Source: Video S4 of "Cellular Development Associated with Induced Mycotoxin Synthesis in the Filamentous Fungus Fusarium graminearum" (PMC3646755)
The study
The authors tag proteins of the fungus Fusarium graminearum with fluorescent proteins and image live cells to ask where trichothecene toxins are made and how they are handled and exported. Tri12p is a predicted membrane transporter implicated in trichothecene export and tolerance; earlier work placed it in the plasma membrane, small motile vesicles (about 1 µm) and larger stationary vacuoles. Earlier work also found that the actin-depolymerizing drug latrunculin A reversibly stops vesicle movement.

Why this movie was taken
To view F-actin and Tri12p together. Strain PH-1Tri12::GFP/Lifeact::RFPA was filmed after 36 h in toxin-inducing (TBI) liquid medium, by spinning disk confocal. Green is Tri12p::GFP; red is Lifeact::RFP, which binds F-actin (patches, cables and lariat-like structures in this fungus). Single panel, merged channels. Clocks in seconds: upper right GFP, lower left RFP; about 59 s in 131 frames, roughly 0.45 s apart. Scale bar 10 µm. A white arrow was added by the authors.

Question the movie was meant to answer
How do Tri12p-labeled vesicles and F-actin structures behave relative to each other over time in a cell under toxin-inducing conditions?

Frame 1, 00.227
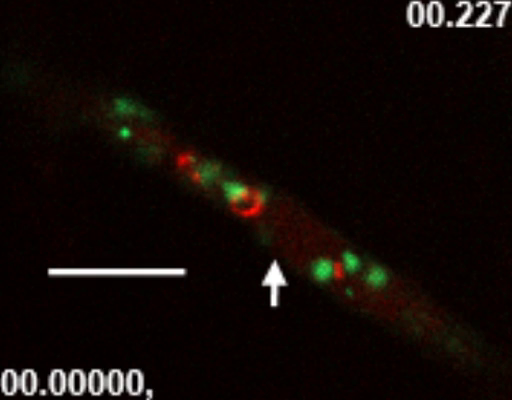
This hyphal cell of *Fusarium graminearum* has spent 36 h in toxin-inducing medium, so it is expected to be making trichothecenes. Tri12p is a predicted membrane transporter, and earlier work placed it in the plasma membrane, small motile vesicles and larger stationary vacuoles, a distribution that fits both toxin export and internal storage. F-actin, reported by Lifeact, could move these compartments as tracks for myosin or by assembling on their membranes. Latrunculin A reversibly stops the vesicles, so their movement needs actin, but that result does not show which actin structure is responsible. Filming both together tests whether they travel together or only share crowded cytoplasm.

At the start, Tri12p fills several round bodies of about 1–1.5 µm, a few smaller puncta and some dimmer, irregular compartments that are probably vacuoles or out of focus. F-actin is concentrated in patches and in a curved, ring-like structure about 2.5 µm across, probably the head of a lariat. A bright Tri12p compartment abuts this ring, and farther along the hypha a short actin bar lies between two Tri12p vesicles. Faint Lifeact signal between them is probably unbound probe or fine actin. These contacts suggest association, but one frame cannot show attachment or motion.

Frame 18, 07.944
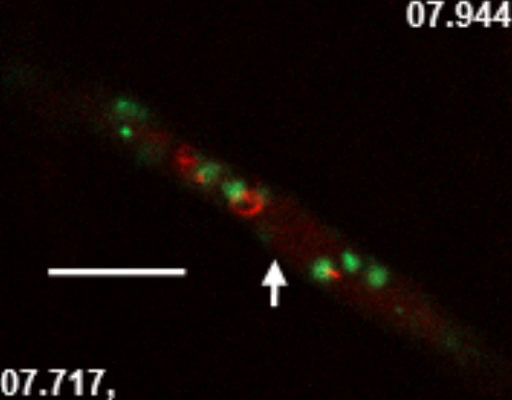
The large Tri12p compartments are held in place while actin beside them rearranges. Over nearly 8 s the round bodies barely shift, and the bright compartment stays against the actin ring. This persistence makes a chance passing encounter less likely, though crowding or a shared anchor could also keep them together. The ring stays put while the Lifeact signal along it varies, and a strand now seems to cross its interior, which could be filament turnover or movement through the focal plane.

The short actin bar stood between two vesicles, wavering slightly, until about 6.6 s. By 7.9 s it has swung lengthwise and its end overlaps the neighbouring vesicle, which has not moved. The bar has probably pivoted, or its filaments have reassembled against the vesicle membrane. Overlap at this resolution does not prove binding.

A small Tri12p vesicle, by contrast, runs. It hovers beside the bar until about 3 s, then covers roughly 3.8 µm in 1.8 s away from the parked group, about 2 µm/s, which is too straight and fast for diffusion. It brushes past the outermost parked vesicle without staying, so contact with a large compartment does not commit it to docking. It then slows beside another faint punctum. No actin cable is resolved along its course.

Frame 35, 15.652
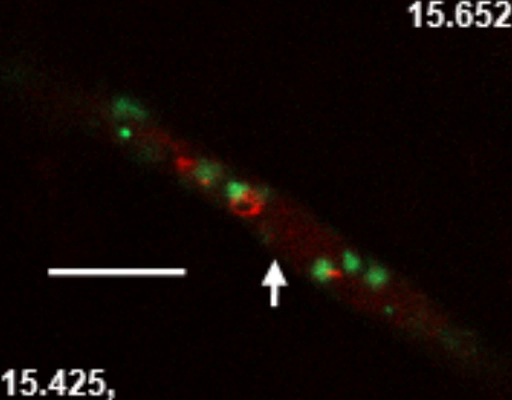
The actin bar now behaves as if tethered to the Tri12p vesicle at one end. Throughout these 7.7 s its near end stays at the vesicle's edge while its free end, about 1 µm away, tilts to one side, then the other, and settles near the middle. The vesicle hardly moves. This makes attachment more likely than the single overlap did, and the back-and-forth swing looks more like thermal or cytoplasmic jostling of a short bundle than directed pulling. If the bar can drive transport, it is not doing so yet.

The larger actin ring also keeps its contact with the bright Tri12p compartment, but its opening has become flatter and the side nearest that compartment looks thicker and less regular. The filaments are probably bending or turning over, although a tilting ring would look similar. Farther along the hypha, a looped actin structure has condensed into a compact patch. So actin is being remodelled while the large Tri12p compartments stay parked.

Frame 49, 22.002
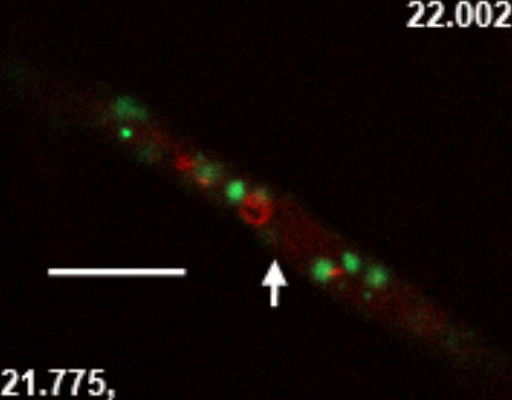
The actin ring is moving independently of the large Tri12p compartment it had overlapped. It holds position until about 18 s, shifts a little under 1 µm along the hypha by about 20 s, then largely stops. The compartment stays behind, and the two now sit edge to edge, so their long overlap was not a rigid link, although a flexible tether remains possible. The ring has also rounded up again, which suggests its flattening was reversible bending or tilting rather than lasting disassembly.

As the ring shifts, a small Tri12p punctum appears on its far rim, stays there through about 21 s, and is gone at 22 s. It is probably a vesicle briefly docked on the ring, but one passing through the focal plane would look similar.

Beyond the actin bar, which stays tethered to its vesicle, what is probably a single Tri12p punctum travels about 2 µm toward the parked vesicles in roughly 2 s, then lingers. No actin cable is resolved along its path, so its driving force remains unclear.

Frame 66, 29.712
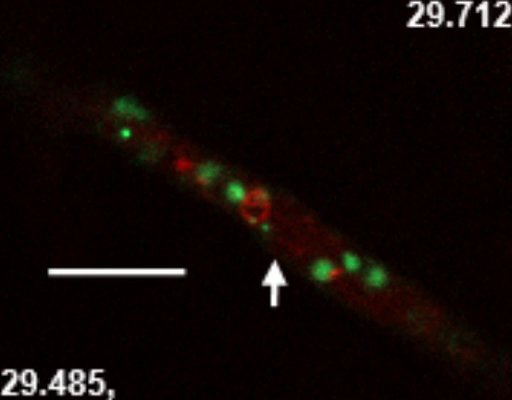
A small Tri12p vesicle makes a round trip between the actin ring and the parked vesicle that carries the bar, while the large compartments and the ring stay put. It leaves the ring's rim at about 22.5 s and can be followed for roughly 4.6 µm until 25.2 s, an average of about 1.7 µm/s. It then jitters beside the parked vesicle for nearly 3 s without merging. From 27.9 s it turns back, and step by step retraces about 4 µm to within 1 µm of the ring by 29.7 s, exceeding 3 µm/s at its fastest. Runs this long and straight need a motor, and the reversal means the vesicle can switch either motor or track polarity.

No actin cable is resolved along the route. A one-way myosin on a uniformly oriented cable would not explain the return, but cables of mixed polarity could. So could microtubules, on which early endosomes of other fungi shuttle by kinesin-3 and dynein (PMC4148197), although latrunculin's effect says actin is somehow required.

A second punctum slides onto the ring's rim from its rear side at about 29.3 s, making brief docking there more plausible. Beyond the bar, another vesicle runs about 3.7 µm away from the parked group between 25.2 and 27.0 s. The bar stays tethered to its vesicle.

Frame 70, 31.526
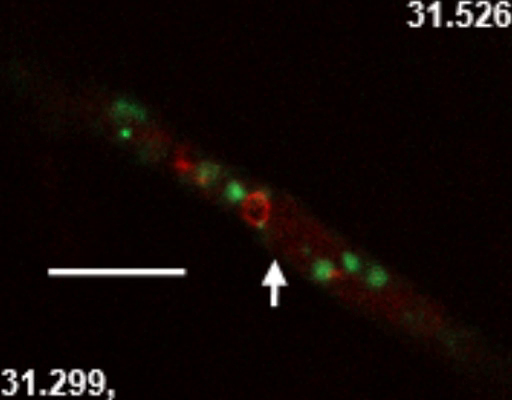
The small Tri12p vesicle that had just come back to the actin ring reverses again and runs to the parked vesicle that carries the bar. It covers roughly 3.5 µm in 1.8 s on a nearly straight course, stepping the same way each time, and takes nearly the same corridor as its previous trips. Repeated use of one path in both directions suggests a lasting track rather than random wandering. Its average speed of about 1.9 µm/s is somewhat below the roughly 3 µm/s of vesicles carried by the class V myosin Myo2 along actin cables in yeast (PMC9671497). Microtubule motors could also produce it, and only the earlier latrunculin result favours actin. Lifeact still resolves no cable along the path, so any actin track is probably too thin or too dim to see. The vesicle fades on the way, probably drifting out of focus, and has not reached the parked vesicle.

The other punctum stays with the ring, creeping about 0.6 µm along or with its rim, which strengthens the case for docking. Meanwhile the strand across the ring's interior fades, leaving one larger opening, through either filament remodelling or tilting.

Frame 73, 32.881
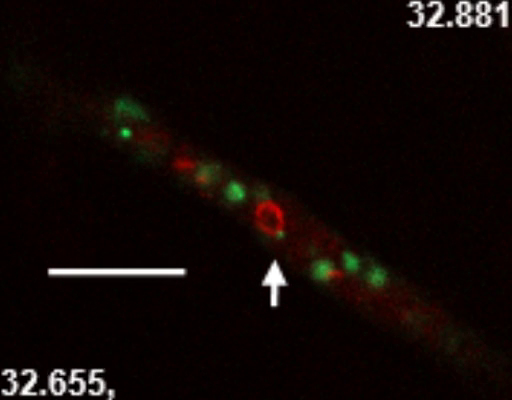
The actin ring has set off along the hypha, and the Tri12p vesicle on its rim goes with it. The ring shifts about 1.2 µm toward the vesicle carrying the bar in 1.4 s, each step longer than the last. The small vesicle advances about 1.6 µm, at first slipping toward the leading side of the rim and then keeping pace. This shared run is the best evidence so far that the two are physically linked.

The parked compartment stays behind, now separated by a gap of about 1 µm, which weakens the idea of a tether between it and the ring. A dim Tri12p patch beside the ring also stays, so bulk cytoplasmic flow is unlikely. Myosin could be pulling the vesicle or the ring along unresolved filaments, or actin assembly could be pushing the ring, though no actin tail is visible. The vesicle's leading position alone does not show which partner drives the other.

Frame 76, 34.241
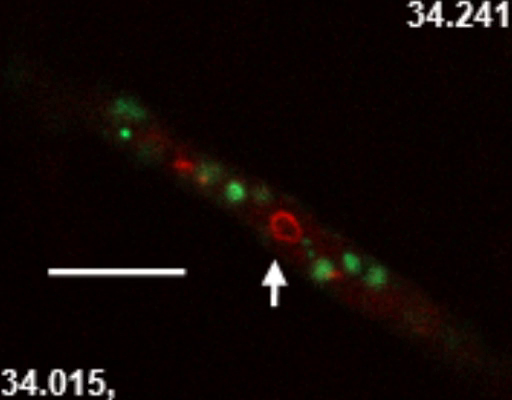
The actin ring keeps travelling along the hypha, but the Tri12p vesicle at its front is now pulling ahead. The ring covers about 1.3 µm in 1.4 s, in uneven steps with the longest last. The vesicle covers about 2 µm, staying at the leading rim until 33.8 s, then stands just off it, with a small dark gap between them. Any link is therefore loose, stretchable or already broken, though both could also be following the same unresolved track at different speeds.

The ring also turns, so that its long axis now lies more nearly along the hypha and points toward the vesicle. That would fit traction at its leading side, but tilting or simple rotation is equally possible.

A second punctum sharpens between this vesicle and the parked one carrying the bar. Faint Tri12p signal was already there, so it probably came into focus rather than arriving. The large compartments and the bar stay in place, again arguing against bulk flow.

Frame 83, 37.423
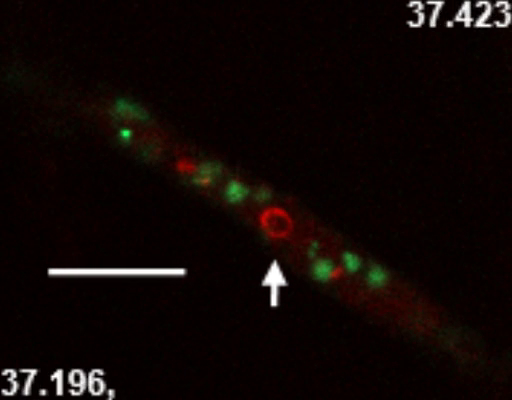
The actin ring and the small Tri12p vesicle it travelled with have now separated. Within half a second the vesicle advances another 0.7 µm or so, then stops near the parked vesicles, while the ring reverses and creeps back about 0.7 µm over 3.2 s. That is much slower than its forward run. The separation between their centres nearly doubles to about 3 µm, so whatever link they had has probably let go. The ring keeps its size and becomes only slightly rounder, its length-to-width ratio going from about 1.3 to 1.24, so its shape gives little sign of stored tension being released. Its slow return could be elastic recoil, diffusion or a weaker opposing pull.

The vesicle and the punctum beside it jostle without net travel. They blur into one shape at about 36.5 s but are distinct again afterwards, so this was not fusion. They stay just short of the parked vesicle, perhaps held by crowding or a tether. The large compartments remain in place, and the bar only swings about its attached end.

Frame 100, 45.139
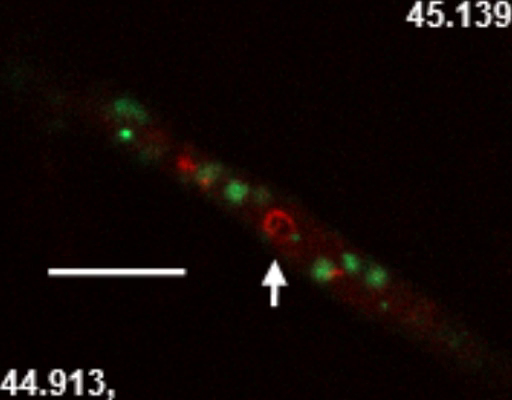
A small Tri12p vesicle shuttles past the actin ring and back without dragging it along, so contact with the ring does not by itself couple their movement. One of the two puncta near the parked vesicles leaves after 37.4 s, reaches the ring's near rim by 38.3 s, skirts its edge and is on the opposite side by 38.8 s, having travelled about 4.3 µm at roughly 3 µm/s. It pauses just beyond the ring, then from about 40.2 s returns along the same edge, and by 42.0 s is back beside the other punctum, 3.8 µm away. The ring rocks by only about 0.4 µm meanwhile. The two-way trip needs motors or tracks of both polarities, and passage so close to the ring could mean that track and ring share a region of cytoplasm rather than a bond.

The two puncta then part. By 42.9 s one has gone to the ring's rim, where it stays through 45.1 s while ring and vesicle edge forward together, a second spell of contact. The other probably slips past the parked vesicle, because a punctum emerges beyond it at about 43.3–43.8 s and runs 3.6 µm farther in 1.4 s, about 2.6 µm/s. A strand curls inside the ring, through filament rearrangement or tilting. The large compartments remain parked.

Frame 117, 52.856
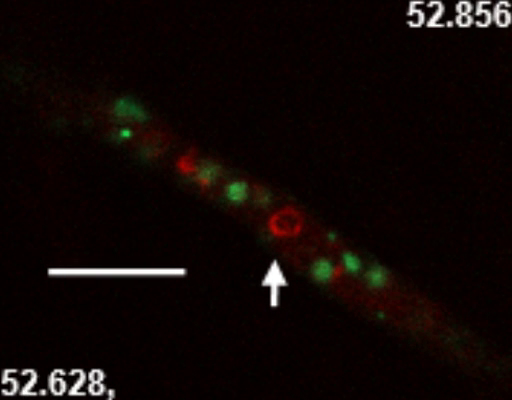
The small Tri12p vesicle breaks its second contact with the actin ring, so this association is again temporary. Between 45.1 and 46.5 s the vesicle shifts about 0.7 µm around the ring's edge, stays beside it through 47.9 s, and stands clear by 49.2 s while the ring holds still. The ring then moves about 0.7 µm toward it between 50.1 and 51.5 s, narrowing the gap, but the vesicle moves on about 1.4 µm toward the parked vesicles and the ring slips slightly back. This time the ring does not follow, so the vesicle can evidently move without it. Weak, reversible binding could explain this, as could a shared unresolved track.

The actin bar swings partway back from about 48 s. It now slants from the edge of its vesicle toward the neighbouring parked vesicle, and less of it overlaps the first, so its long attachment is looser than a fixed anchor and it may bridge both. Beyond the bar, another vesicle runs about 2.6 µm toward the parked group between 50.6 and 52.0 s, then turns back about 1.3 µm, reversing without meeting the ring. Farther back, the compact actin patch opens into a hook, so its earlier condensation was probably reversible folding or tilting. The large Tri12p compartments remain parked.

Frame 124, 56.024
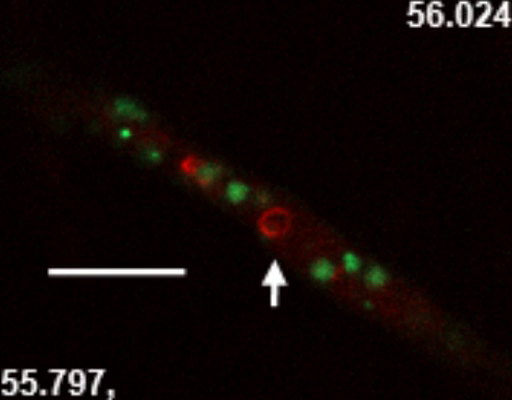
The actin ring and the small Tri12p vesicle now part in opposite directions, so neither needs the other to move, and the vesicle probably delivers its Tri12p to a parked compartment. The ring slides back about 0.7 µm, most of it by 54.7 s, then nearly stops. This slowing return is what elastic recoil would give, though a weakening pull or drag would look similar.

The vesicle waits until about 53.8 s, moves roughly 0.7 µm toward the parked vesicles by 54.7 s, and is no longer separate by 55.1 s. At that moment the nearest parked vesicle gains about 13% in Tri12p signal and keeps the gain through 56.0 s, while its two parked neighbours do not brighten. The step is slightly more than the small vesicle's own signal. Its shape, irregular throughout, does not change. This fits close docking or fusion; overlap in depth remains possible, and mixing of contents is not shown.

Beyond the bar, another punctum jumps about 1.2 µm toward the parked group in 0.45 s, then stalls. At the rear of the hypha, a vesicle appears beside the bright fixed punctum at 54.2 s, moves about 1.3 µm toward the actin patch by 55.1 s and waits there. The bar dims by 56 s, through either filament loss or defocus. The large compartments stay parked.

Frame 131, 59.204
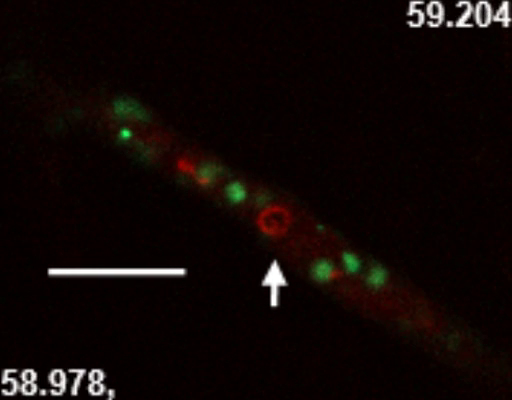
Small Tri12p vesicles keep moving in both directions while the actin ring stays parked, so transport does not depend on the ring travelling. Just beyond the bar, the punctum reverses its earlier run: it starts outward at about 57 s and can be followed for roughly 2.2 µm away from the parked group by 58.3 s before it fades. Another punctum, visible by 58.7 s, moves about 1.2 µm from the ring's side toward the parked group in 0.45 s. That speed, near 2.6 µm/s, fits motor transport, again with no resolved cable. At the rear, the vesicle near the actin patch drifts back toward the bright fixed punctum and is lost by 57.4 s.

The parked vesicle that took in or captured the small vesicle keeps its raised Tri12p signal to the end, about 4 s in all. A vesicle merely crossing above or below it would have been likely to leave sooner, so stable docking or fusion is favoured, without proof that the membranes joined.

The ring holds its outline around an inner strand. The actin bar swings back lengthwise onto its first vesicle and partly regains brightness, so its dimming was probably partly defocus. Overall, the movie supports brief, reversible contacts between Tri12p vesicles and actin structures, without showing which actin powers the runs.

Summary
In this toxin-induced hypha, Tri12p marks large, nearly stationary compartments and small vesicles that wait, run, stop and often reverse. Lifeact shows F-actin in patches, a short bar and a ring about 2.5 µm across, probably a lariat head. The ring overlapped a parked Tri12p compartment for about 18 s, then shifted off it by 20 s. A small vesicle left the ring's rim at 22.5 s, ran about 4.6 µm to the parked vesicles, returned by 29.7 s and set out again. From about 31.5 to 34.2 s the ring ran roughly 2.5 µm along the hypha with another vesicle at its leading rim. The vesicle pulled ahead and stopped near the parked vesicles, while the ring crept back. At 37.4–42.0 s a vesicle ran past the ring and back while the ring barely moved. A vesicle was at the rim from 42.9 s and left by 49.2 s. Around 54.7 s ring and vesicle moved in opposite directions, and at 55.1 s the vesicle vanished at a parked compartment, whose Tri12p signal rose about 13% and stayed up. This probably is delivery, but toxin was not imaged. Runs of about 2–3 µm/s need motors. Latrunculin results support actin dependence, yet the reversals require tracks or motors of both polarities, and microtubules are not excluded.

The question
The movie answers partly. Small Tri12p vesicles and the actin ring touch briefly, sometimes travel together, and separate again. The joint run at 31.5–34.2 s, seen at 32.881, is the strongest evidence of linkage; the renewed contact at 45.139 shows reversibility. Vesicles also move without the ring, as in the round trip before 29.712, the passage past the ring before 45.139 and the runs near 59.204. Most large compartments stay parked while actin remodels. The movie does not show whether ring or vesicle leads, or whether both follow a hidden track. GFP is recorded 0.227 s after RFP, so a vesicle moving at 1–2 µm/s would appear 0.2–0.45 µm too far ahead of the ring. No drug or motor was tested here.

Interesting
1. The actin ring travels as a unit, then slides back, keeping its overall size while its outline changes. It may be a stable bundle pulled by myosin on finer filaments. Confidence is moderate for the movement, low for the mechanism. Faster volumetric imaging, photobleached marks on the ring and a conditional myosin V mutant would test this.

2. The actin bar swings onto one Tri12p vesicle by 7.9 s and pivots about that end for some 40 s. From about 48 s it leans back toward the neighbouring parked vesicle, then swings lengthwise again by 59 s. One or both vesicles may carry an actin-binding anchor or nucleator. Confidence is moderate for persistent contact, low for binding. Super-resolution imaging and formin or Arp2/3 inhibition could test it.

3. A bright, small Tri12p punctum behind the actin patch stays within about 0.1 µm of one place for the whole minute, although other small vesicles move. Size alone may therefore not determine motility; it could be anchored to the cortex or lack a motor. Confidence is high that it stays, low on why. Co-imaging myosin V, endosome and plasma-membrane markers would help.

